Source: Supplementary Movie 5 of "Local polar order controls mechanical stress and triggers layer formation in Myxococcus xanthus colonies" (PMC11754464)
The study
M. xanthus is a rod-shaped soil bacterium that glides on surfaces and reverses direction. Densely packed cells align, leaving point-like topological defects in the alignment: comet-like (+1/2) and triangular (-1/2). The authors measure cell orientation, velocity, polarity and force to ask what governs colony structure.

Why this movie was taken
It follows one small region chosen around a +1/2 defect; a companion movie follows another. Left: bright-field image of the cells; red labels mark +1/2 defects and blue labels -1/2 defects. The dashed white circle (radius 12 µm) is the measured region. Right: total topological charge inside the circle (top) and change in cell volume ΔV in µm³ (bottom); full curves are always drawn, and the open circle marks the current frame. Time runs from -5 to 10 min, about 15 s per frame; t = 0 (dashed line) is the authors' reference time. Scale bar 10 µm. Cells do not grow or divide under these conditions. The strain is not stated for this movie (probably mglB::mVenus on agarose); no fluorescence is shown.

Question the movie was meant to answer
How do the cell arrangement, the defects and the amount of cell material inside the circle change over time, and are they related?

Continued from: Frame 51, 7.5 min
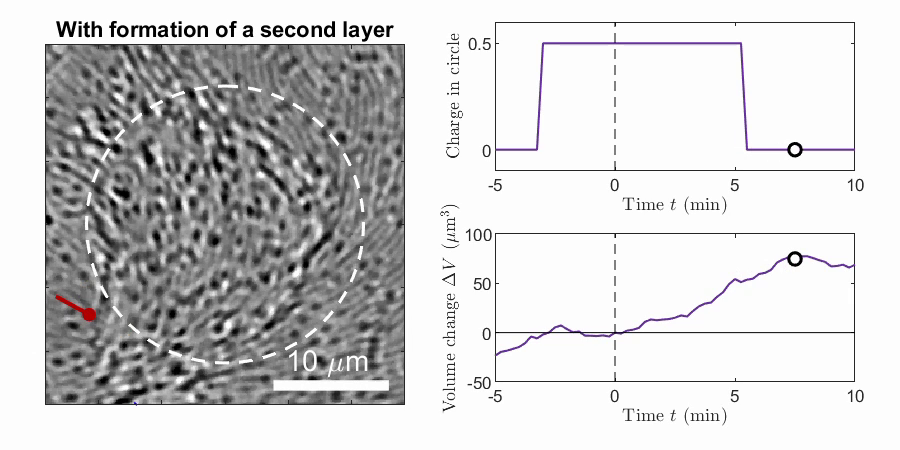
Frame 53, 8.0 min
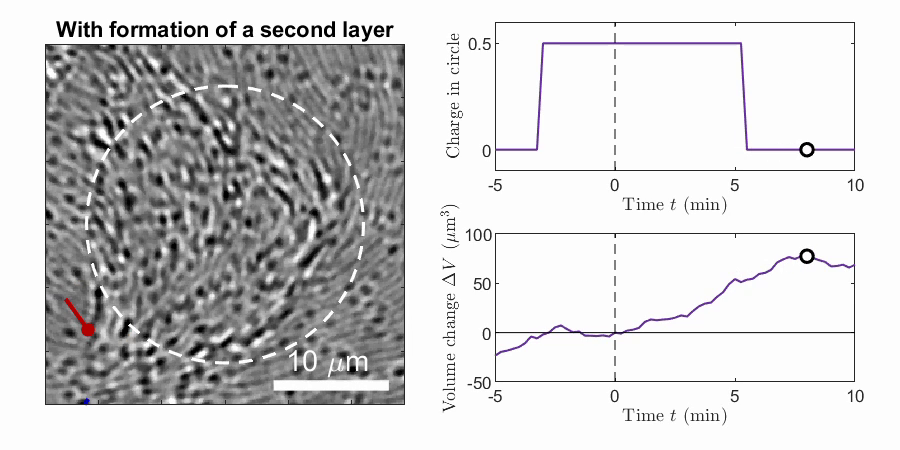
The stack has stopped growing within the measured region, and its upper cells seem to be settling along its margin. ΔV gains only about 2 µm³, nearly all in the first 15 s, and holds near 77 µm³, so the balance between arriving and departing cells continues without another inflow pulse.

By 8.0 min, high-contrast rods just inside the lower edge lie end to end along the boundary, continuing the arc on the right flank. Cells directly outside this arc look flatter, although stacked rods persist outside on the side nearer the +1/2 defect. Cells at the edge of the upper layer have probably turned to glide along it rather than outward, which would limit spreading there. A thin water film over the colony could be pressing them down, or they may be following the cells beneath.

The +1/2 core advances about 1.5 µm head-first, then slips back sideways, ending about 3 µm outside as its tail swings about 45° and partly returns. The -1/2 arm reaches within about 6 µm of it, but the -1/2 core is still hidden, so pairing remains unproven. Charge stays 0.

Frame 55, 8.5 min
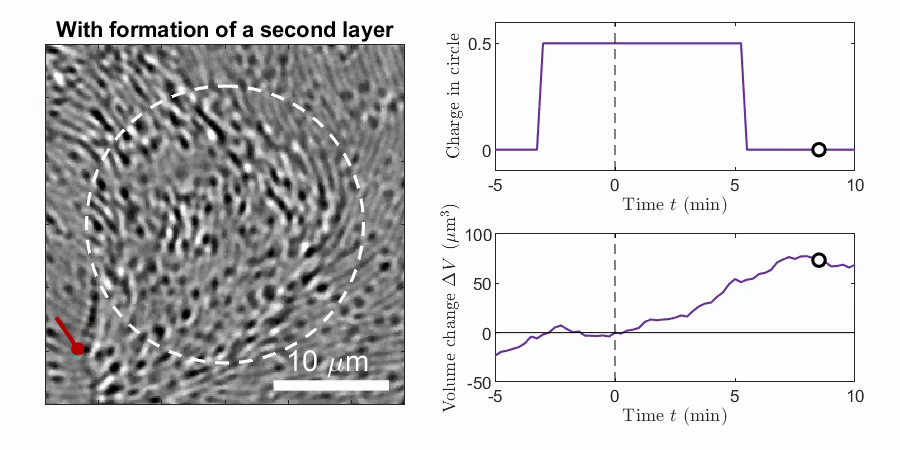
The stack begins to lose a few cells from the measured region, so the balance between arriving and departing cells tips toward outflow. ΔV falls in two steps, the second larger, by about 4 µm³ to roughly 73 µm³, probably 2-4 cells' worth. Nearly all the accumulated material therefore remains, although the +1/2 core moves about 2 µm, mostly in the last 15 s, and ends nearly 5 µm outside. Its retreat could weaken any inward flow, but outward gliding from the crowded stack could also explain the loss.

The high-contrast arc just inside the lower edge fades by 8.5 min, leaving a flatter area dotted with dark cell ends, so the settling along that margin I described at 8.0 min did not last. Its cells probably dispersed, levelled out or crossed the boundary. Left of centre, a bundle of short parallel rods appears by 8.2 min and persists, so upper cells still align locally. Charge stays 0; the -1/2 arm leaves the view without any visible pairing.

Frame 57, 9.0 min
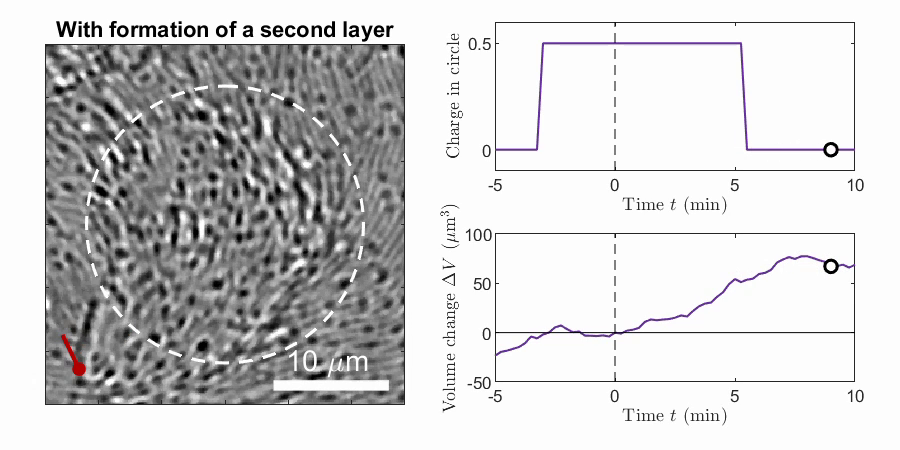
The stack keeps losing cells from the measured region, so the outflow that began after 8.0 min is now more than a brief fluctuation. ΔV falls about 6 µm³, mostly in the last 15 s, to roughly 67 µm³. That is about 10 µm³ below its peak, probably 5-10 cells' worth, yet most of the accumulated material remains.

Rods in the upper half and on the right flank still show high contrast, so the second layer is probably thinning or spreading rather than collapsing. The bundle left of centre also survives, with a few clearer parallel rods, so local alignment there outlasts the net loss. The lower part stays flatter and dotted with probable cell ends, and similar dots lie beyond the boundary. Cells may be leaving this way, but individual crossings cannot be followed.

The +1/2 core advances about 1.7 µm roughly head-first, then shifts sideways, ending nearly 6 µm outside. Its retreat accompanies the loss, but crowding and ordinary motility could also drive cells out. Charge stays 0.

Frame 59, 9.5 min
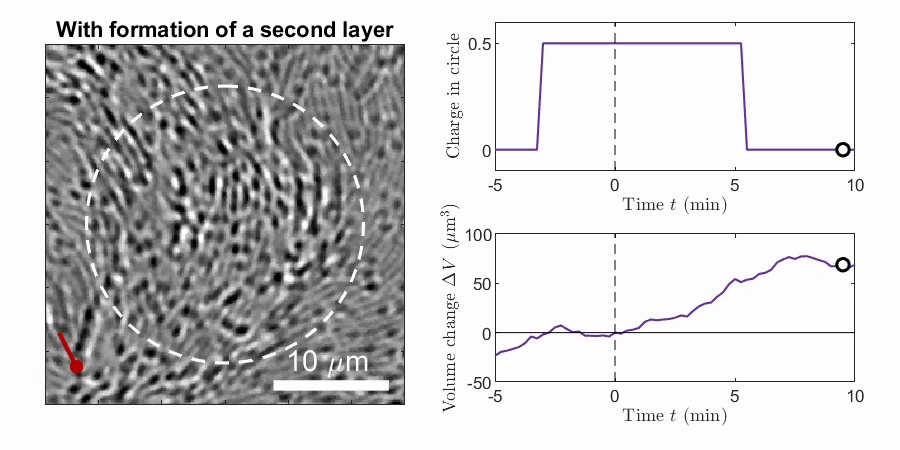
The stack stops losing cells for now and its remaining upper cells become more ordered. ΔV recovers by only 1-2 µm³, to about 68 µm³, probably one cell's worth, so arrival and departure are again nearly balanced. The preceding loss now looks more like a pulse of outflow than the start of collapse.

From 9.2 min, several short, parallel rods appear beside the surviving bundle near the centre, and right-flank rods form longer, curved rows by 9.5 min. Crowded upper cells are probably aligning through contact as they glide, although less tilt could also make them look longer. On the upper left, longer rods cross the boundary, giving a possible route for exchange, but their direction cannot be followed. The lower part remains flatter, with a few distinct rods.

The +1/2 core moves about 1 µm head-first and then back, still nearly 6 µm outside, while its tail swings only slightly. With the defect still as far away and charge at 0, the stack nevertheless holds its cells, which weakens the idea that its retreat drove the loss.

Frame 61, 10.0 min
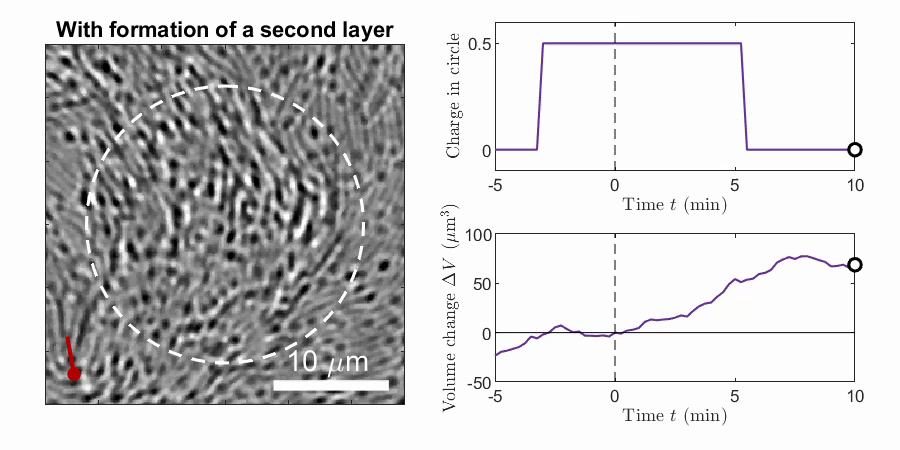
The stack holds its cells to the end of the movie as a lasting patch of partial second layer, still exchanging a few with its surroundings. ΔV dips about 2 µm³ by 9.8 min and recovers to about 69 µm³. If cells are about 0.5 µm thick, that is well under half a full layer over the circle, fitting a sparse or partial upper layer.

High-contrast rods remain in the upper half and on the right flank, become slightly clearer along the upper-left edge by 10.0 min, and still cover much of the surface beyond the boundary there. The stack therefore extends past the circle, so ΔV samples only part of it. The ordered bundle near the centre breaks into fewer, bent rods, so its alignment was temporary.

The +1/2 core jitters by about 1 µm and ends just over 6 µm outside. In this region, stacking began around an enclosed +1/2 defect, but the gain outlasted its exit by over four minutes. The defect probably helps start accumulation, with crowding and adhesion sustaining it, though one region cannot prove cause.

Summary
*M. xanthus* rods glide lengthwise and align by contact, and with no growth or division, material builds up only when more cells enter than leave. From -5 to -3 min cells filled two bare gaps, about 15% of the circle, raising ΔV from about -23 µm³ to just below zero, and a +1/2 defect became countable where the streams met. It moved mostly head-first to the circle's centre by -1 min without sustained accumulation, then dwelled nearby. From about 0 min high-contrast rods, probably cells over or tilted out of the first layer, appeared on its tail side. By 2.8 min they spanned roughly 17 µm, with the defect at their front, and by 5 min they reached well beyond the circle. The defect left at 5.5 min, yet ΔV rose from about 53 to 77 µm³ by 8.0 min, then slipped to about 69 µm³ by 10 min. That is under half a layer, so the second layer stayed partial. Motility and crowding probably pushed cells up; adhesion may have held them.

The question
Partly. Stacking began around an enclosed +1/2 defect, and about two-thirds of the peak gain after t = 0 came while the charge was +0.5 (frames 0.2–5.2 min). This agrees with earlier work linking *M. xanthus* defects to layer formation (cited in PMC11135144). But the link is not moment to moment: the defect was present for three minutes before sustained gain (-3.0 to 0 min), and the stack grew after its exit (5.8–8.0 min). Nor is an enclosed defect enough: in the companion region a +1/2 stays inside the circle from about -3 to 10 min, no second layer forms, and ΔV stays between about -23 and +5 µm³, ending near its minimum. In another movie from the study, a second layer only a few micrometres across, just ahead of a +1/2 defect, grows and then mostly shrinks while the defect stays. The movies therefore fit a defect helping to start a layer under some further condition, and here the layer persists without it. The -5 to -3 min gain was gap filling, a separate process. Chosen regions cannot prove cause; replicates, -1/2 defects and defect-free regions are needed.

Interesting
First, closing one gap left two countable defects: a +1/2 at its inner end at -3.0 min and a -1/2 at its outer end about a minute later. A hole may store a balanced pair in its border and release the members as its ends fill. I am moderately sure, since detection may fail beside bare surface. Measuring how cells turn around many holes before and after closure would test it.

Second, stacking started while the core dwelled, not when the defect formed. The core moved about 7 µm from -3.0 to -0.5 min but only about 1 µm from then to 2.2 min, apart from a one-frame jump of its mark. A core that stops may let cells converge on one spot long enough to climb. Confidence is low: the companion core also lingers late without stacking, and here another high-contrast patch arose outside the circle just before t = 0. Comparing core speed before onset across many defects, with and without layers, would test it.

Third, inflow looked pulsed (3.0–3.5, 4.5–5.0 and 6.2–6.8 min). Groups may arrive together or reverse in near synchrony. But ΔV in the companion region also swings by up to about 9 µm³ in half a minute, so only the 4.5–5.0 min rise (about 13 µm³) clearly stands out, and confidence is low. Tracking sparsely labelled cells, and comparing a non-reversing *frz* mutant, would separate these.

